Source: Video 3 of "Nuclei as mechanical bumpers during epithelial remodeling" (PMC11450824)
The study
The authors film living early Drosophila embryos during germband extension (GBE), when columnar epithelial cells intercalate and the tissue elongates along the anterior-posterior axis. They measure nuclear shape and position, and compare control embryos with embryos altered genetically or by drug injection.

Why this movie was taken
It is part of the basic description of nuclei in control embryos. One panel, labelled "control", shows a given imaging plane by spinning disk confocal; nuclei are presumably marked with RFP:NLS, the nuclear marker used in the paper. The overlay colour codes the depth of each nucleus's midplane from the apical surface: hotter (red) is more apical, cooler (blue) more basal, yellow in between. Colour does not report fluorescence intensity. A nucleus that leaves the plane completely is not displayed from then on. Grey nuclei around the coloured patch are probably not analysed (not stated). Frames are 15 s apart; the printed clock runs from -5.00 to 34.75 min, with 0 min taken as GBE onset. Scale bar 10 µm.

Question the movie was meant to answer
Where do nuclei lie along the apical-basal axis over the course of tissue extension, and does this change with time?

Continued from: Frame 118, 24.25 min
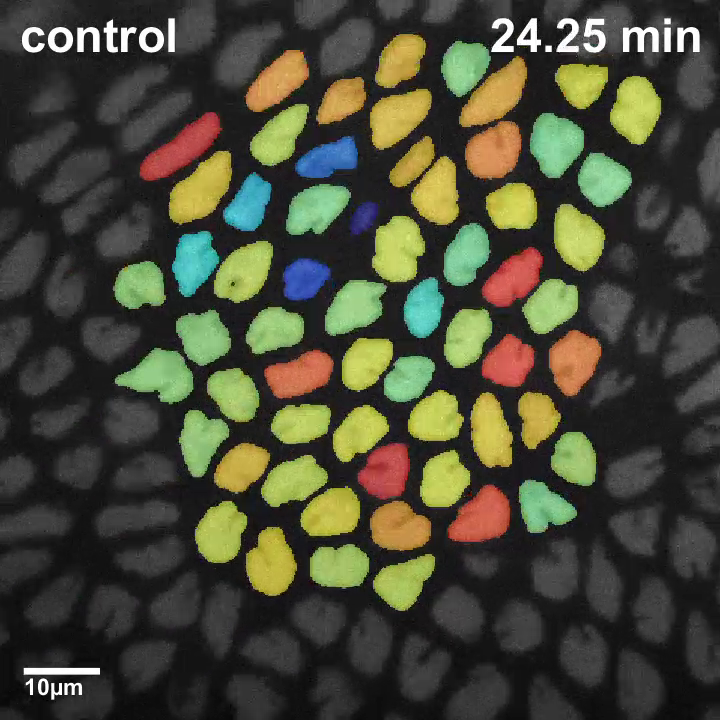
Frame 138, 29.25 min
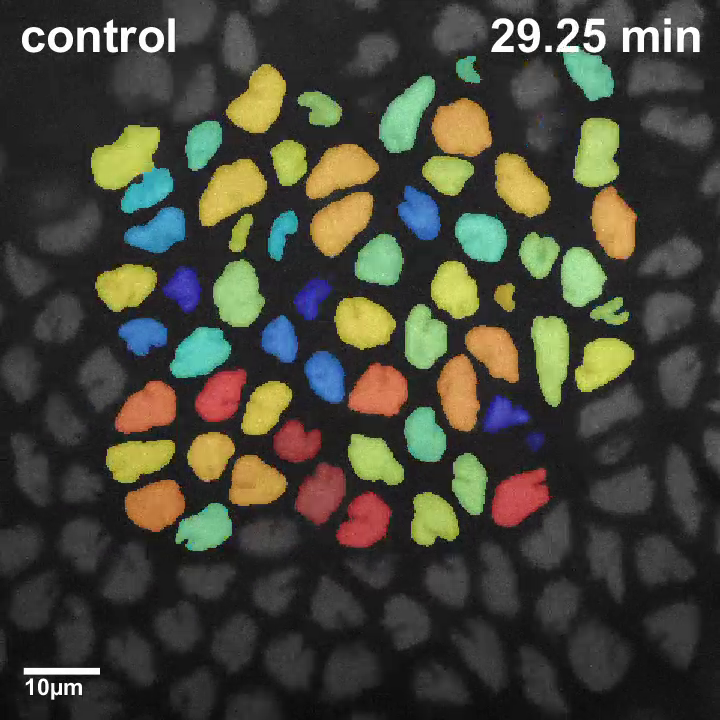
Nuclei now separate strongly in depth, ending the broad climb of the earlier minutes; the depth difference between adjacent nuclei roughly doubles. In mid-patch, three adjacent nuclei become clearly basal: one sinks steadily from the start, while the other two drop mainly after 27.50 min. Meanwhile, two neighbours nearer the lower margin climb from upper-intermediate to the most apical level by about 27.50 min, and the formerly most apical nucleus beside them then descends. Opposite movements this close together cannot come from a uniform change in cell height; crowding or cell-specific motor forces probably drive them.

Across the patch, nuclei move about 18% farther apart along the extension axis and roughly 17% closer across it. Neighbour exchange is visible: two mid-patch nuclei lying along the axis are pushed apart, from about 8 to 13 µm, as a very apical and a very deep nucleus close in between them, though membranes are unlabelled. Nuclei at opposite depths can thus slide together as their cells become neighbours, which may ease intercalation. Sinking also occurs without any exchange.

The nearly lost deep nucleus regains section area yet stays very basal.

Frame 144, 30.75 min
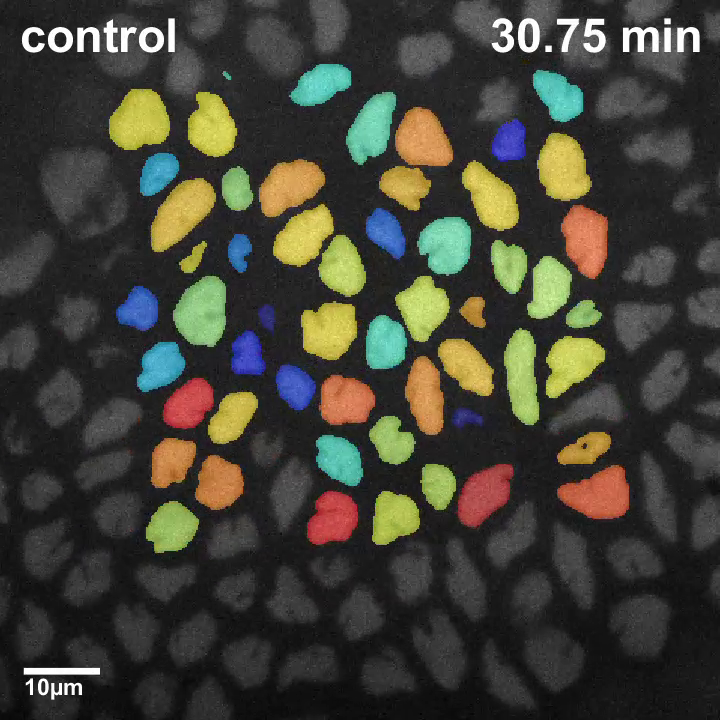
The epithelium keeps driving neighbouring nuclei apart in depth. The three adjacent mid-patch nuclei that recently sank go deeper still, and one shrinks to a small remnant in the plane. Close beside them, one nucleus rises from mid-depth to upper-intermediate while another falls below it. Nearer the lower margin an adjacent pair swaps ranks by about 30.00 min, with no visible change of places. Such pairwise exchanges again fit crowded nuclei yielding past one another, or cell-specific motor forces, and need no intercalation.

At the upper-left edge of the patch, some nuclei swell and round up with smooth outlines, losing their lobes. These cells are probably entering mitosis, the first after gastrulation, which begins in local domains; no division marker is present.

Convergent extension is modest: the patch lengthens 2-5% in its upper and middle parts, almost not at all lower down, and narrows 3-7%. No new neighbour exchange is clear.

One shallow nucleus nearly vanishes at 30.00 min, then regains section area, so small sections are not always deep nuclei. The two most apical nuclei are no longer analysed, but unanalysed nuclei at their expected positions suggest they remain in the tissue.

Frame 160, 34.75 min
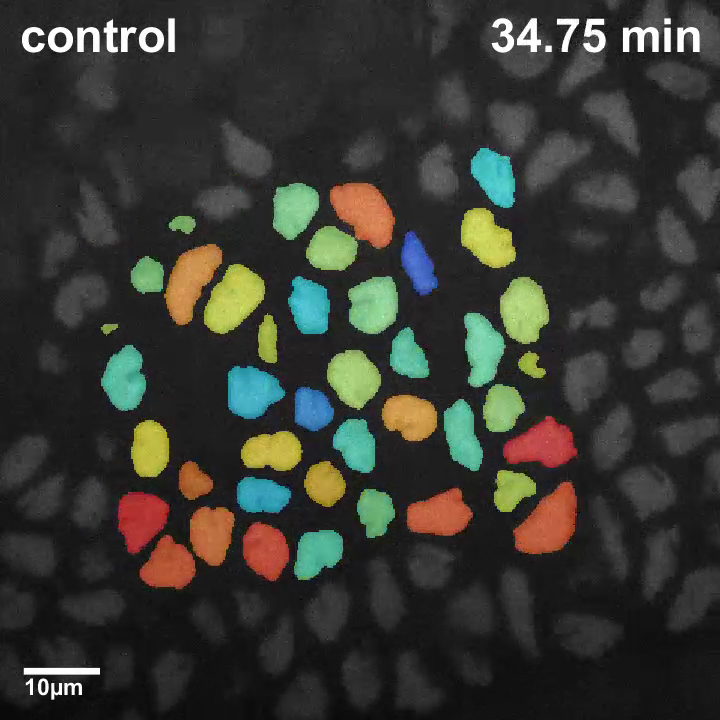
The epithelium ends the movie with its nuclei still changing depth cell by cell, while cells along its upper edge appear to enter mitosis. There, one tracked nucleus becomes a smooth disc about 9 µm across and fades, and several others lose their outline as their RFP spreads into faint clouds about 10 µm wide. That is what a nuclear marker does when the envelope breaks down; no division is seen completed. By 34.75 min this strip has almost no sharp nuclei, so nuclei lost there need not have sunk.

In the upper patch one elongated nucleus sinks steadily from upper-intermediate to strongly basal, mostly after 32.00 min, while the nucleus beside it rises to very apical by 32.00 min and later drops slightly. In mid-patch two adjacent nuclei become basal as the next one barely changes. Lower down, a flattened apical nucleus falls below mid-depth while its neighbour rises to upper-intermediate. Such divergence again favours crowding or cell-specific forces over a shared change in cell height.

The three deep mid-patch nuclei shrink and leave the plane, so the displayed set now underestimates basal spread; several apical nuclei at the lower margin are newcomers.

The patch lengthens by another 5-8% and narrows about 15%, with no clear neighbour exchange; rounding cells beside it may be pressing on it.

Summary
In this columnar epithelium, wide nuclei must fit inside cells that are changing shape and position. At -5.00 min they form a nearly level, closely packed layer with a more basal margin. From the first minutes most move basally at different rates, so by 0.00 min deep nuclei already lie beside shallower ones. From about 2 to 10 min the sheet is stretched across its future axis, probably by the closing ventral furrow. The printed zero precedes real lengthening: the patch begins to extend at about 10 min, which is where a companion movie of the same embryo puts onset. Nuclear dispersal therefore starts well before the tissue elongates and needs no neighbour exchange. Nuclei in the lower half rise from about 9.50 to 14.50 min. Extension is fast from about 16 to 25 min; the patch ends more than 2.5 times longer and less than half as wide. Meanwhile neighbouring nuclei stay about equally spaced in both directions, so cells must be exchanging neighbours, and several exchanges can be followed between 22 and 27 min. Nuclei rise from different depths during fast extension, then neighbours diverge strongly after 24 min. In the last minutes cells at the upper edge probably enter mitosis. Shared changes in cell height could explain regional trends; crowding or motor-driven movement could explain the opposing paths. This movie tests neither, but other work shows that dispersal needs microtubules [PMC12697561].

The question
Nuclei start mostly at similar depths and then disperse along the apical-basal axis, so their position does change with time. The contrast between -5.00 and 0.00 min shows this most clearly: an early basal shift with much wider spread. By 21.25 and 23.50 min many nuclei have risen, and from 26.75 min onward the displayed nuclei range from very apical to strongly basal, with adjacent nuclei differing most. The movie therefore answers clearly that depths diversify and individual nuclei move both ways. It answers the average trend only partly, because nuclei leave the plane, the deepest reach the end of the depth scale, apical newcomers enter, dividing cells probably drop out, and the sheet travels. Cause and representativeness remain unresolved from this one embryo.

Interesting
1. Adjacent nuclei exchange depths without their cells visibly changing places, for example by 9.50 and 30.00 min. Crowded nuclei may displace one another. The swaps are fairly certain, the cause is not. Three-dimensional tracking with membranes could test whether paired movements exceed chance, and laser displacement of one nucleus whether its neighbour responds.

2. Many nuclei change from irregular notches at -5.00 min to one pronounced cleft by 9.50 min, with fewer open clefts later. Other work finds stable, colchicine-resistant microtubules embedded alongside nuclei at this stage [PMC12697561], and clefts remain visible in the paper's companion movie of colchicine-injected embryos, so these microtubules may hold the cleft. I am moderately sure of the trend, since the cutting plane affects clefts. Imaging lamin and perinuclear microtubules in full volumes, with Patronin or CLASP reduced, would test this.

3. Nuclei are most elongated near 20.50 min (median length-to-width about 1.6, against 1.4 at 15.50 min) and partly recover by 23.50 min while extension is still fast. Cells may stretch first and then relax as neighbour exchange takes over. This is tentative, because the sample changed. Following cell and nuclear shape in the same cells would show whether they change together.

